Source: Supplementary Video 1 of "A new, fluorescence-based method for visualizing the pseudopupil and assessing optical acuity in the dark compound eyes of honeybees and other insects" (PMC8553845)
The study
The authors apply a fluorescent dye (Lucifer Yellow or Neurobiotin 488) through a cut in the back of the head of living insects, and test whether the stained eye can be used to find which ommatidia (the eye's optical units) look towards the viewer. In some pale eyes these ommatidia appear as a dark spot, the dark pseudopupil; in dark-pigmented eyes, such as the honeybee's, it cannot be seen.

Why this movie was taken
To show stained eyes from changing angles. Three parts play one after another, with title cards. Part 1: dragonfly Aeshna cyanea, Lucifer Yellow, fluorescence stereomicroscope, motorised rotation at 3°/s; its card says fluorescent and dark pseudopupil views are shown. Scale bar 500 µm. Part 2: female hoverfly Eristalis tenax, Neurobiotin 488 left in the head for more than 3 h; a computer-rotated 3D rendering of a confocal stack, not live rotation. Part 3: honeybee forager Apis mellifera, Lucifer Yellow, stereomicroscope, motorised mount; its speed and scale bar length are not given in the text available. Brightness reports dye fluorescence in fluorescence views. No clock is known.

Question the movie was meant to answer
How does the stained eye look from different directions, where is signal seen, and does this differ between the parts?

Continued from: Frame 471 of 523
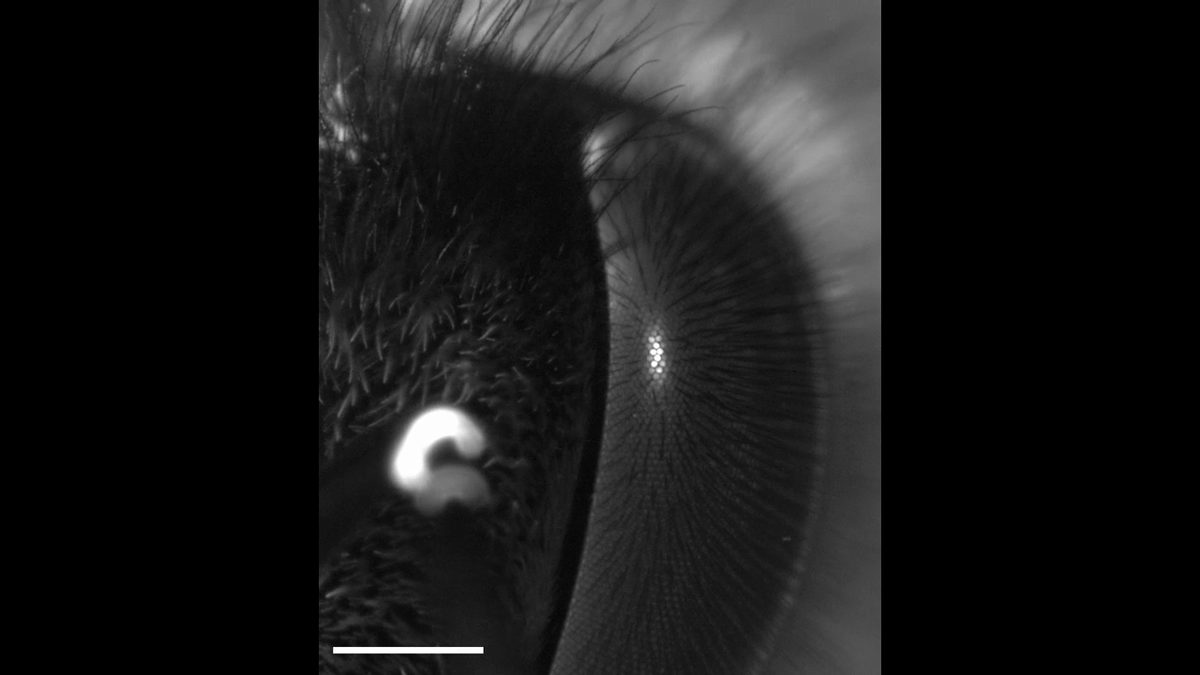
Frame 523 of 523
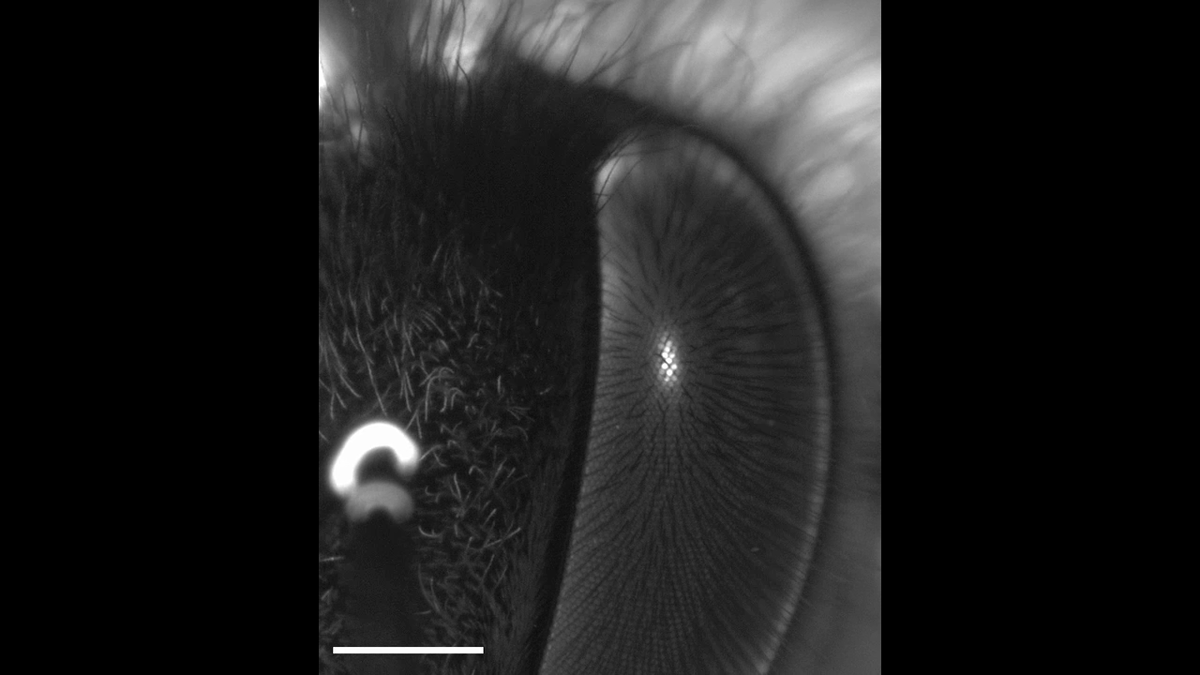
The honeybee's eye passes the emission from lens to lens across several facet columns. A tiny bright mark fixed on the cornea turns toward the face while the bright cluster moves away from it, and the cluster's gap from the inner margin grows by nearly half while the visible eye widens only by about a tenth. Foreshortening alone cannot explain this, so the slip I called probable is now well supported.

The handover is gradual: brightness shifts among neighbouring lenses while the cluster stays about as bright and confined. The light fills most of each facet, as expected if Lucifer Yellow emission guided by the rhabdom leaves through the whole lens; a corneal reflection should probably be a smaller point. An unstained eye would be needed to exclude it.

The faint glow of the other facets probably comes from cornea or stray dye. A confined, travelling signal thus appears clearly in the bee, more ambiguously in the dragonfly, and not in the hoverfly rendering, where the cornea dominates.

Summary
Each ommatidium gathers light from one direction through its lens onto a light-guiding rhabdom. Dye in the photoreceptors can reverse this path, so that emission leaves only through lenses aimed at the viewer. No clock is known, so times are frame numbers.

In the dragonfly (frames 31–151), a compact bright group slipped across facets, its gap from the face margin growing from about 0.2 to 1.4 mm. It passed right across a dark streak fixed on the cornea, which moved the other way. The core was brightest around frame 75 and faded until about 121; a dim surround travelled with it, probably the dark pseudopupil, though the core lay off-centre within it.

In the hoverfly (181–335), the corneal lenses glowed across the whole eye. Hair shadows and a ringed spot stayed with their lenses, as a rendered stack requires. The return swing repeats the outward views in reverse, and sudden brightness jumps recur at the same tilts, so they come from rendering.

In the honeybee (405–523), about ten facets shone in an otherwise dark eye. The role passed gradually to facets farther from the inner margin, while the cluster stayed bright.

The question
The movie answers partly: it shows clearly where signal appears and that the parts differ, but does not prove the signal's source. In the bee, a confined cluster moves between facets as the head turns (405, 471, 523), behaving as a fluorescent pseudopupil should in an eye whose dark pseudopupil is invisible. In the dragonfly, a core and dim surround travel together (83, 121, 151); slip is clear and the lit facets were nearly filled with light, which favours guided emission, but fading leaves a corneal glint possible. In the hoverfly, signal is broad and fixed to the cornea (181–335); this recorded stack cannot test slip, and shows no convincing pseudopupil. Species, dye and imaging method differ together, and no unstained eyes are shown.

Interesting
The bee's bright cluster is elongated along the eye's long axis (405–523), and shortens by about a fifth between 405 and 471 with little change in width. Bee optical axes are usually taken to diverge less vertically than horizontally (0.9° against 1.6°) [PMC6093169], giving finer vertical sampling; the shortening may reflect a regional change. I am fairly sure of the shape, less of the cause, since foreshortening narrows the group and dye may load unevenly. Counting facets crossed per degree of rotation about two axes would test it.

The bee's interommatidial hairs radiate from the cluster, and this centre travels with it (471, 523). Hairs and optical axes probably both lie near the local corneal normal here, so hairs would shade their own facets little. I am moderately sure; a corneal reflection would sit there too. Measuring hair and optical axes across the eye, with unstained controls, would test it.

The dragonfly's core fades as more rimward facets take over (75–121), while the bee's does not. Dye may load unevenly or bleach, screening pigment may move, or the core may be a glint. I am unsure. Rotating back, moving the lamp and sectioning the eye would separate these: a core that brightens again on return argues against bleaching or pigment movement.

